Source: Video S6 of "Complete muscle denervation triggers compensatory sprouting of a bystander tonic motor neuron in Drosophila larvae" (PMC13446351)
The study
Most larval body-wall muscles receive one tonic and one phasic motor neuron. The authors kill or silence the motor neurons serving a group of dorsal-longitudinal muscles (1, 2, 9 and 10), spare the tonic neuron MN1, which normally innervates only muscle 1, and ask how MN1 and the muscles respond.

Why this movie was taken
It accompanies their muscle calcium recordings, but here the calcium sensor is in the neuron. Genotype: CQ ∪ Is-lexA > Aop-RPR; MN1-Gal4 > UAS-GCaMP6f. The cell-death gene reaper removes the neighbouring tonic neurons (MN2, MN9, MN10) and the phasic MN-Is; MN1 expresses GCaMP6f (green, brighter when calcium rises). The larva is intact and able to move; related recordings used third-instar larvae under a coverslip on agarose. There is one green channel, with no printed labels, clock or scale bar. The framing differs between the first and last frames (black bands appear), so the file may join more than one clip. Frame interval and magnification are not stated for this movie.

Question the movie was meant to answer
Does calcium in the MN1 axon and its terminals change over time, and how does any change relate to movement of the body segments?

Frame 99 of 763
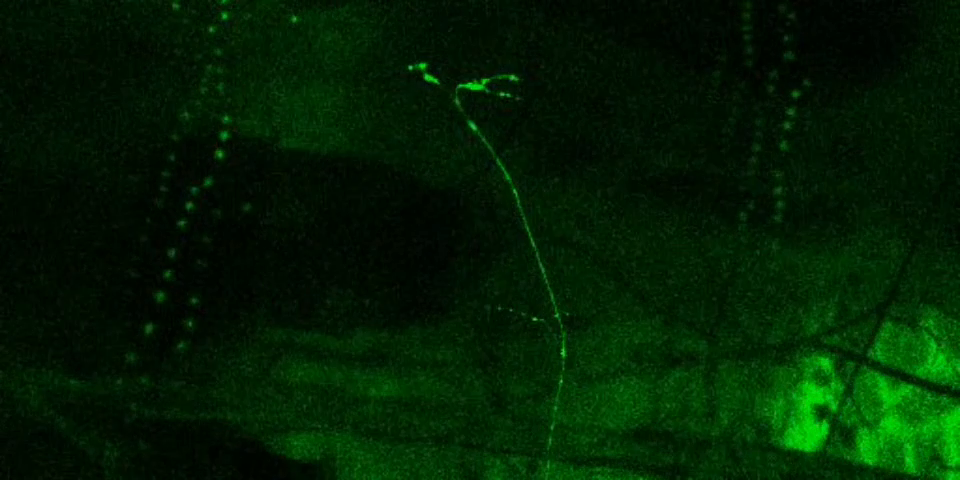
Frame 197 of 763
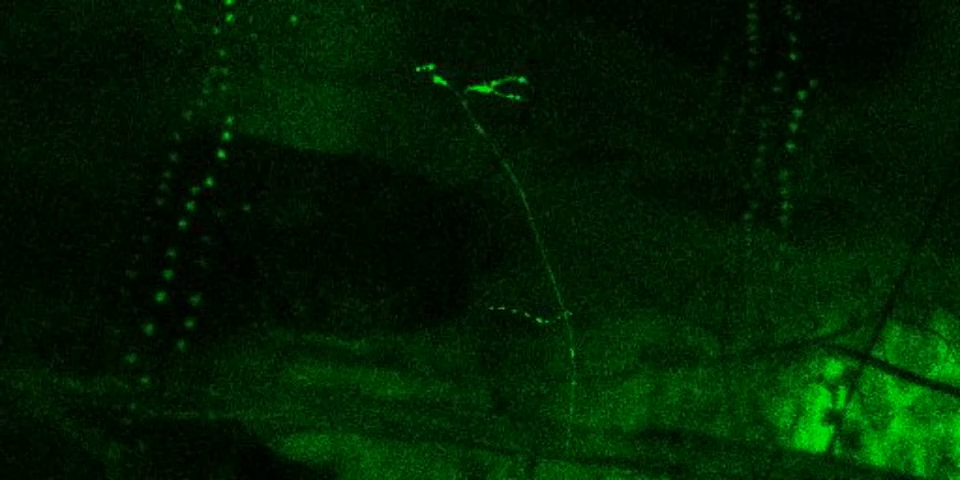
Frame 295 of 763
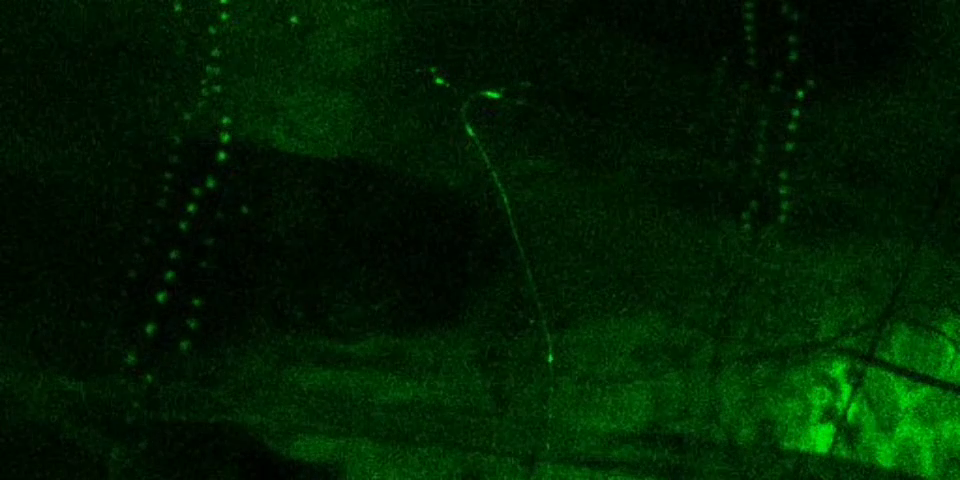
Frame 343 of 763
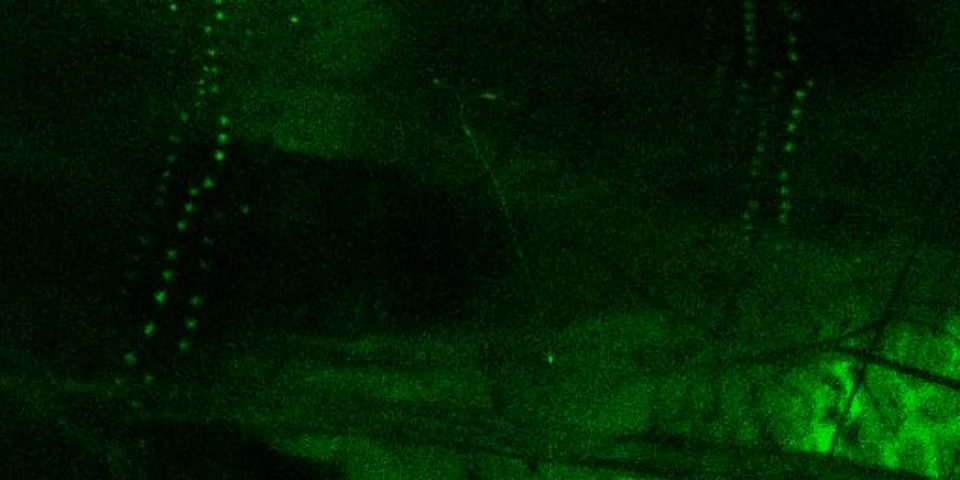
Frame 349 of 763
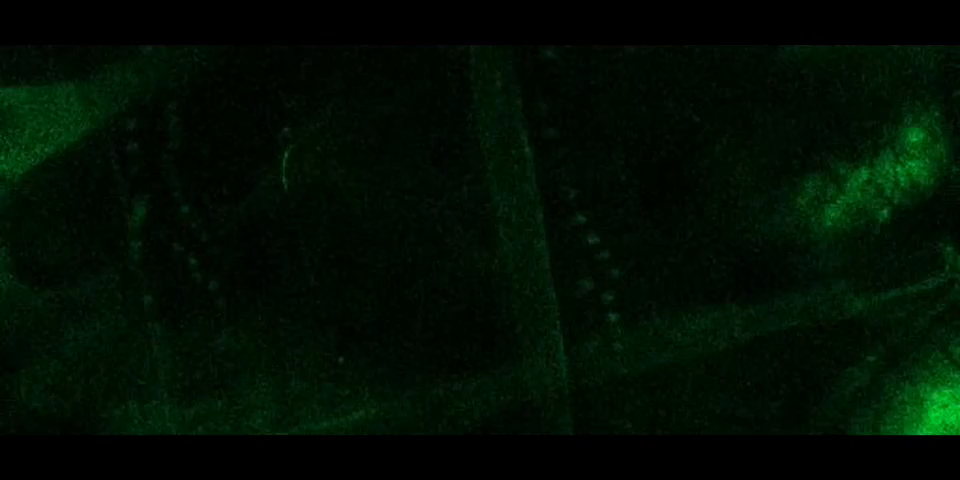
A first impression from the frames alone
MN1-labelled axon carries a calcium-active beaded side branch away from its main arbor, in both clips. Seen: a thin beaded branch leaves the axon far from the main arbor in two fields (clear at frames 44, 66, 218, 478, 587). It lights with the terminals and ahead of most of the axon, so it behaves like boutons, not like a bare axon collateral. Known from the background: MN1 normally serves only muscle 1. Inference: it may be an extra contact on a vacated muscle (2, 9 or 10). It could also be normal anatomy, a surviving MN-Is, or another driver-positive neuron. The movie shows neither muscle edges nor controls.

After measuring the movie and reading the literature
Spared motor neuron's side branches light up
After its neighbours are killed, a surviving fly-larva motor neuron shows bead-like side branches, on 2 of the 3 axons visible, that light up with calcium together with its main endings, which is what the source paper made this movie to show.

First, what cannot be shown here. The movie has no control animal, muscle outline or synaptic marker, and none of the three other movies opened records calcium in the neuron. In clip 1 a test also came out against the simple picture: the place where the side branch meets the axon is not a fixed branch point.

The observation itself holds. When the other dorsal motor neurons are killed, the spared neuron MN1 carries a low side branch in 2 of the 3 axons visible; the third shows none in view. In both, the branch lights whenever the main ending does, in 3 of 3 bursts. It reaches half-height within 4 frames of the ending and 20-30 frames before the axon, while empty background stays flat. Boutons should behave so, because calcium enters mainly at release sites (established knowledge). That these are boutons is inferred.

In clip 2 the twig and its base move as one piece on a moving axon, so the join looks real. In clip 1 about nine or ten beads lie on both sides of the axon, keep their spacing, and the axon slides across them by up to about 10 pixels. The true attachment may be lower, or the string may belong to another labelled fibre. I favour MN1 because the driver is reported as MN1-specific and the stained tissue in Figure 1D shows a similar crossing string positive for MN1-GFP and Dlg.

Read as extra contacts on vacated muscles, the idea is the source paper's own. The legend of this movie says sprouted MN1 axons and junctions show GCaMP activity. Figures 1, 3, 5 and S1-S3 show the branches and their controls, with ectopic branches in 70.3% of segments. The movie supports active side branches; the target muscle, release and cause rest on the paper.

One possible leftover shrank on testing. Pooled signals suggested that the branch dims before the main ending. Bouton by bouton, the times overlap in clip 1: 97-113 for beads and 101-117 for 10 of 13 terminal boutons in burst 1. Only clip 2 keeps a difference, 725-729 against 729-759. That is one burst at one axon, with bouton size, brightness and focus uncontrolled.

What remains is a good illustration of a published result, plus a caution about where the clip 1 branch attaches. I score it low.

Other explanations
1. Another labelled fibre crossing MN1 in clip 1: about 20%. For: the trunk slides over the string and no attachment is resolved. Against: 94G06 is reported as MN1-Ib only, onsets match the terminals (though co-active motor neurons could too), and Fig 1D shows a similar crossing string positive for MN1-GFP. In clip 2, about 4%.

2. Surviving MN-Is: about 3%. For: MN-Is normally has many branches in this field (Fig 2A). Against: the sensor is under MN1-Gal4, and Fig S3 reports loss of the ablated neurons' Dlg.

3. Normal MN1 anatomy: about 4%. For: control branching is not zero in Fig 1F. Against: control MN1 ends on muscle 1 without such low branches in Figs 1D, 3A and 5A.

4. Focus, motion or compression artefact: under 2%. Bead spacing is fixed, it recurs in two bursts, and empty boxes stay flat.

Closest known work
PMC13446351 (source; opened) is the nearest: same genotype, same branches, same movie, same conclusion. What is left as new is only detail: bead and twig rise before the axon in 3 of 3 bursts, and the sliding crossing in clip 1.
PMC13596154 (opened; abstract only available): the same group's counting protocol for such sprouts; no calcium mentioned.
PMC7424871 (opened, passages): 94G06 restricted to MN1-Ib; removing one input gave no sprouting onto muscle 1 from other motor neurons. It cites Chang and Keshishian 1996 for ectopic innervation after laser ablation (not opened).
PMC12067288 (opened, passages): presynaptic GCaMP6f bouts in type Ib terminals of larvae; no sprouts.

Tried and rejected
Whole-field registration smeared the neuron. A fixed twig box in clip 2 gave a false late onset, corrected by tracking. A rigid join was sought in clip 1 and not found; the same kind of displacement test does find one in clip 2. The 'branch dims sooner' idea was weakened by a bouton-by-bouton test. I had blamed saturation: no measured pixel reaches 250 and the file maximum is 230, so hard 8-bit clipping is excluded, though the flat plateau could still be a ceiling set before export. The third axon counts against a universal claim. Timing against segment contraction was not measured.

